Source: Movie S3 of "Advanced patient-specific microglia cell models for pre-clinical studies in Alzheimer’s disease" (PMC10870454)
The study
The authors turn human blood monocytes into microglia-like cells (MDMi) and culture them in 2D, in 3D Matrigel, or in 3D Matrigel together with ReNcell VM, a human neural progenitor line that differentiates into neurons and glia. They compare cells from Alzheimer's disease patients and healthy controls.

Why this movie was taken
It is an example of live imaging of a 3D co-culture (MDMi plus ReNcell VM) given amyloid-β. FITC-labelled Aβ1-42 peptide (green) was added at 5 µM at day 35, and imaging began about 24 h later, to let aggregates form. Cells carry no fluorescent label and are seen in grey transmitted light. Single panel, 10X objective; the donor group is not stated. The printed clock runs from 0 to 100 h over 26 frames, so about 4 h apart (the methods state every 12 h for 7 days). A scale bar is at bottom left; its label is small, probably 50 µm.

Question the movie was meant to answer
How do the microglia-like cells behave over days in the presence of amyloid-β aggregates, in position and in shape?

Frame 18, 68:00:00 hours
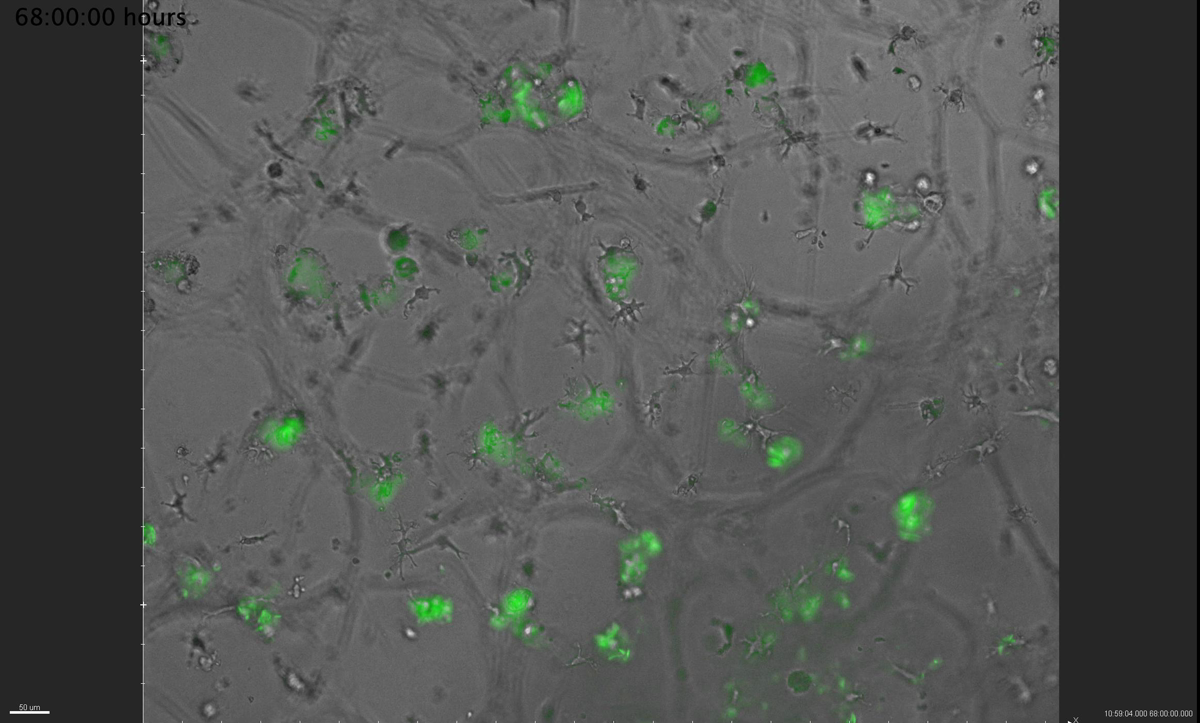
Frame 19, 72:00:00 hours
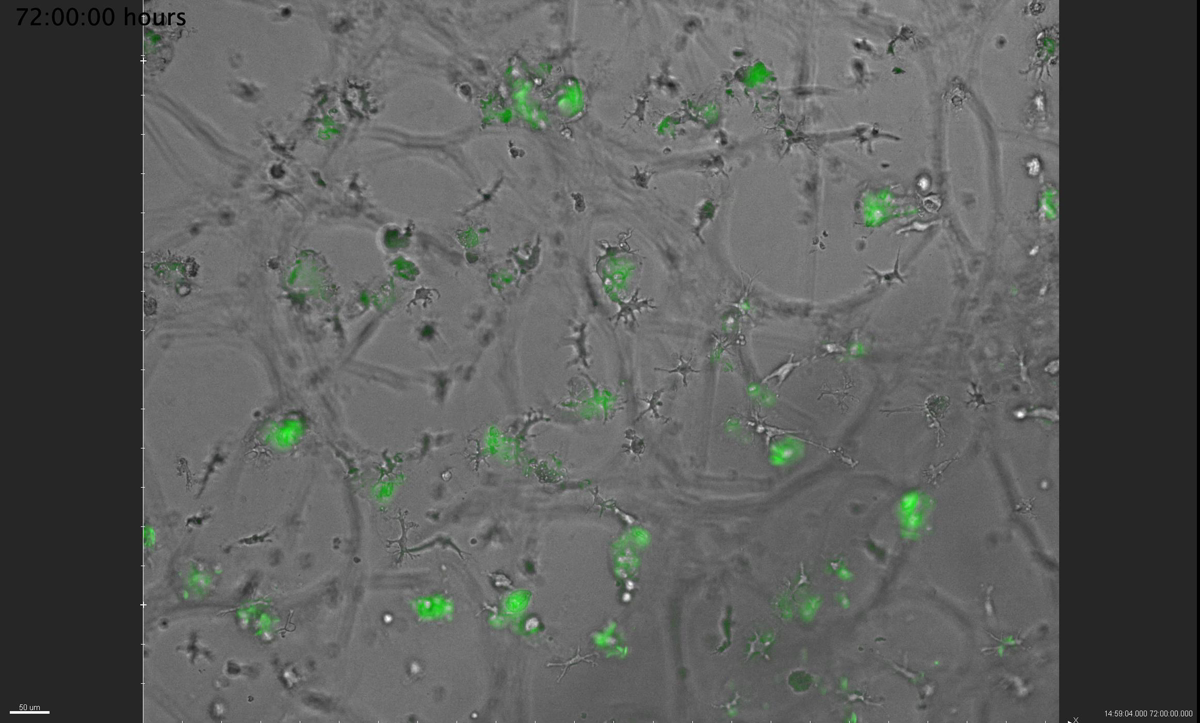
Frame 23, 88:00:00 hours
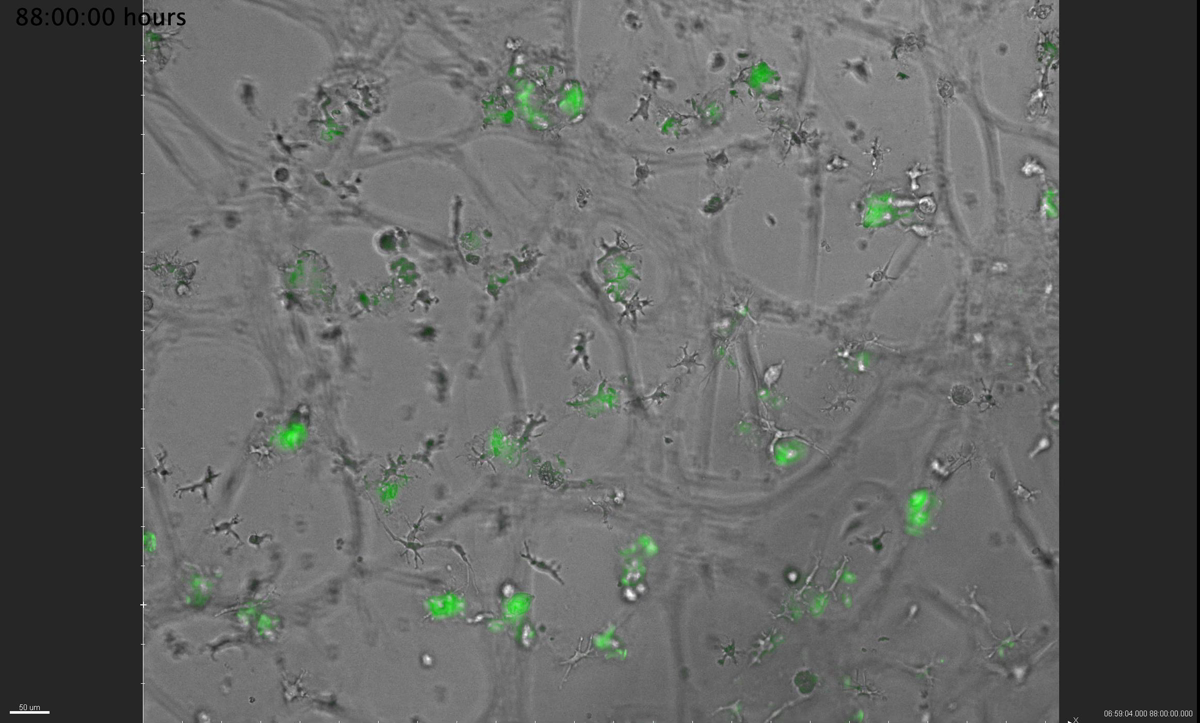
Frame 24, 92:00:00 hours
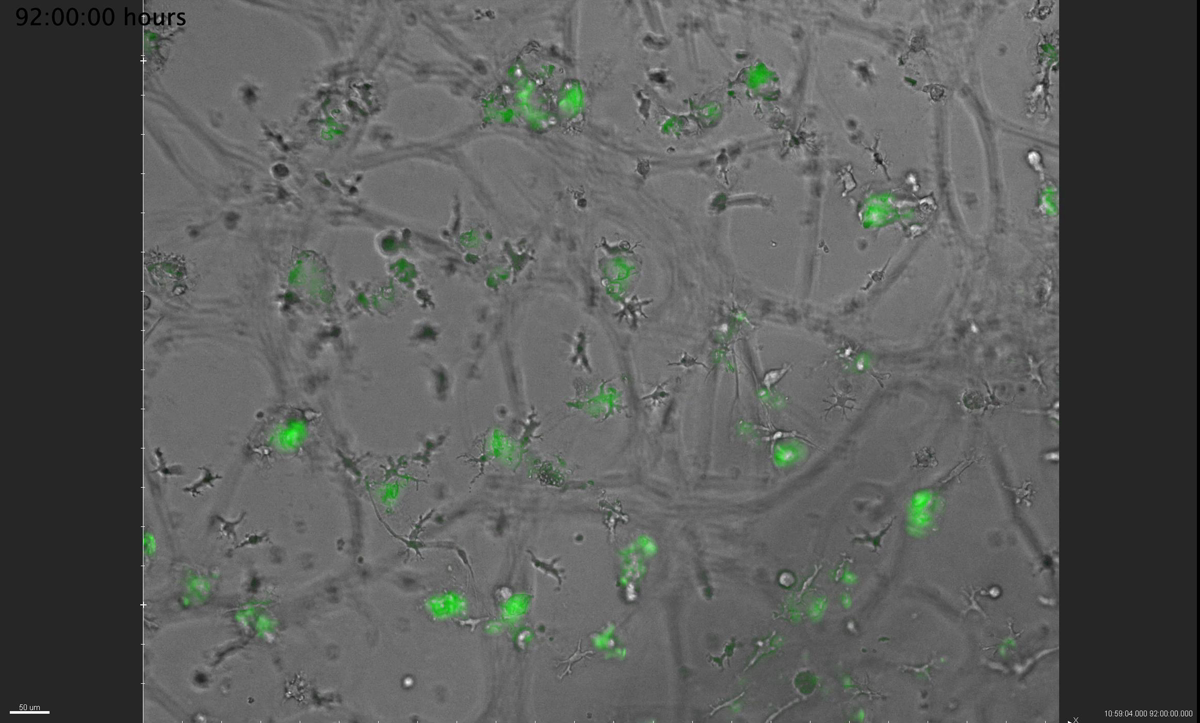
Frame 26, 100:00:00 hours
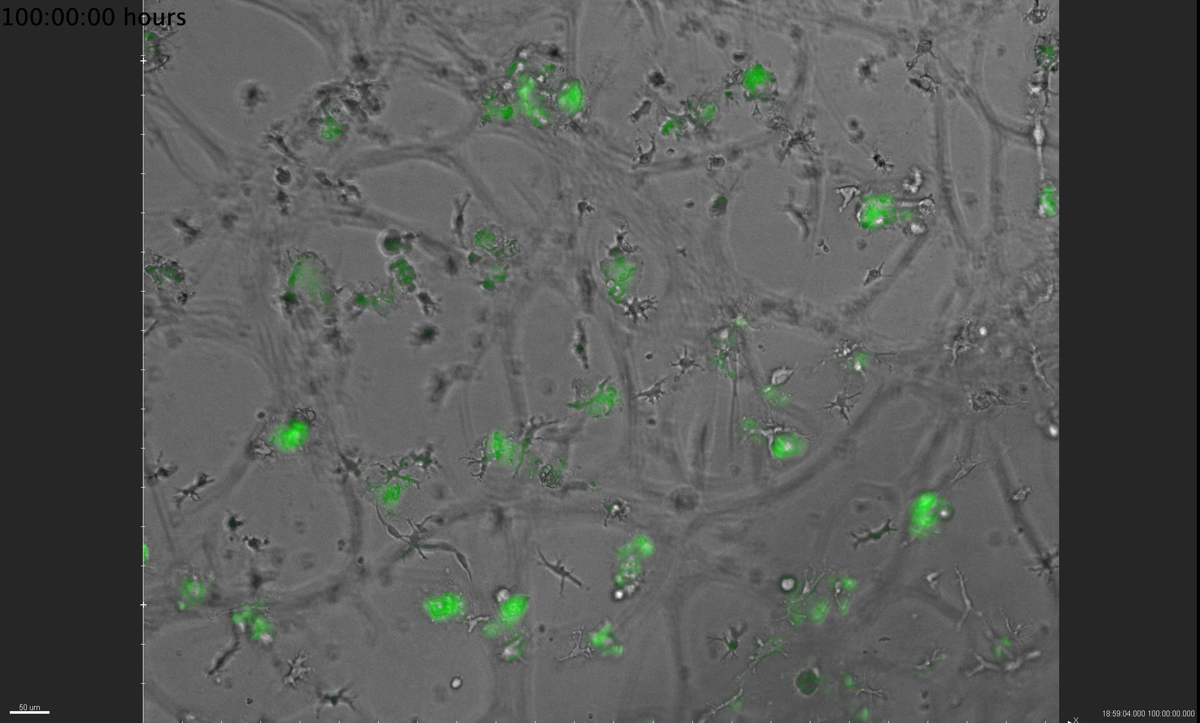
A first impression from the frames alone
A tent of fine straight lines fans out from a point beside the deposits that moved together. Seen: from about 76 h, and clearest at 84-100 h, fine straight lines converge on an apex near the uppermost small Aβ puncta and branched cell, and spread down toward the cable. No comparable fan is evident there early on. The notes do not describe it. It appears after the three nearby deposits shift upward together (mostly 64-68 h). Inference: the lines could be neurites, cell extensions or matrix fibres drawn taut between a contractile node and the cable. That would give a physical cause for the group shift and favour network or gel tension over individual cells reeling in amyloid. Alternatives are gel wrinkles, or a neurite fan growing into focus.

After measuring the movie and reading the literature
Straight fan of fibres predates the amyloid shift
A fan of fine straight lines does appear beside the amyloid clumps, but part of it is visible about 16-20 hours before they move and keeps its angle, while clumps above and below close in on one place, so in this single event the fan does not look like the rope that pulled them.

What could not be tested comes first: nothing here shows a force. The movie is unlabelled, has one frame per 4 h, and holds one fan and one group shift. The other two movies are rotating renderings.

The culture is a mesh of neural cables in gel with microglia-like cells and green amyloid. The first reader saw a tent of straight lines appear after three clumps moved, and proposed that tension in it moved them.

The tent is real but its timing was misread. Its left part matches the late pattern from 44 h: mean r 0.80 in frames 12-16, equalled at 2 of 400 random sites, against -0.32 to 0.41 in frames 1-11. Its bright ray lies near 100 degrees before and after the shift. Only the fine needles at the apex are new, from about 84-88 h, after the shift. Against my reading: the match weakens to the 72nd-76th percentile at frames 17-18, the ray is lost at frame 18, and the fan's contrast is ordinary in most frames. An older fibre could also become loaded later, so timing weakens the pulling idea without excluding it.

The shift is also real. Between 60 and 68 h three of three lower clumps rose 33, 26 and 16 µm. Two of two upper puncta fell 14-15 µm in the first 4 h; after that their identities are ambiguous, though the pair ends lower. Automatic linking finds 4 of 6 nearby tracks moving in and none out, while no window starting in frames 1-14 or 19-24 has two inward tracks there. Two-sided nodes with three or more inward tracks occur nowhere else in the field. The node was chosen after seeing the event. Clumps to the right and the bottom cable did not follow, so drift and whole-gel shrinkage do not fit.

A bright straight fibre seen just before the shift looked like a better rope, but its contrast falls only at frame 18 and then recovers, so I withdraw it as evidence.

My inference is that the fan is process bundles crossing a mesh hole (65%), as the paper's TUBB3 image suggests. Cells hauling clumps are at least as likely as network tension for the shift. The paper reports only microglial distance, speed and clustering. Zippering, tension-straightened axons are known (PMC5478281). What is left as new is one two-sided convergence of amyloid, cause unknown.

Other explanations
1. The fan pulled the deposits (first reader). About 7%. For: same place, roughly the same direction; fan pattern weakest around frames 17-18, so it was disturbed by the shift. Against: left part present 16-20 h before; angle unchanged before and after; needles come later; bottom cable at its foot still; upper puncta move down. A pre-existing fibre could still become loaded later, so timing alone does not exclude it.
2. Other network tension centred on the node, fan a by-product. About 25% for the shift. For: 4 of 6 tracks inward, 0 outward, both sides; oblique cable swings by eye. Against: right and far-right deposits and the bottom cable do not move; bright fibre evidence is weak because its contrast recovers after frame 18.
3. Individual MDMi carrying deposits along fibres. About 50% for the shift. For: cells sit on the moving deposits and change shape. Against: five deposits in the same 8 h. Cell identity is unlabelled.
4. Focus change making lines visible. About 30% as a contributor. For: fine texture rises late in two of three patches and multiple z-planes were acquired. Against: large-deposit sharpness stays 22-32.
5. Drift or compression: under 5%.
6. Gel wrinkle: about 5%, not excluded by unlabelled light.

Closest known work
Nearest opened: PMC5478281 (passages): axon shafts zipper into bundles, axons straighten under pull, explant contraction pulls the network. Same: straight bundles in a reorganising network. Differs: mouse olfactory explants, no microglia, amyloid or 3D gel. Left as new: only amyloid deposits converging on a node of a 3D human microglia-neural culture, n = 1, cause unknown.
PMC9581577 (passages): human neuron-astrocyte clusters fuse, leaving nerve-like strands. Differs: planar arrays, no microglia or amyloid.
PMC6478854 (passages): contracting fibroblasts deform collagen and attract macrophages. Differs: collagen, fibroblasts, no amyloid.
PMC6414652 (abstract): cells stretch fibres, then recoil.
PMC11425970 (abstract): microglia gravitate to Aβ; no mechanics in the abstract.

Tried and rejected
Tile line score: did not single out the fan. Orientation energy in boxes: rose to 3.7 at frames 25-26, but an off-focus cable gives 1.1-1.6 early, and an empty box reaches 3.4 at frame 5, so it is not specific. Random-apex contrast: fan ordinary in most frames. Block matching of matrix: too noisy to test gel movement. First centroid tracker: mis-seeded for several blobs, replaced. Automatic linking drops or swaps one upper punctum. Bright fibre as the load-bearing element: withdrawn as a finding, since contrast recovers after the shift.

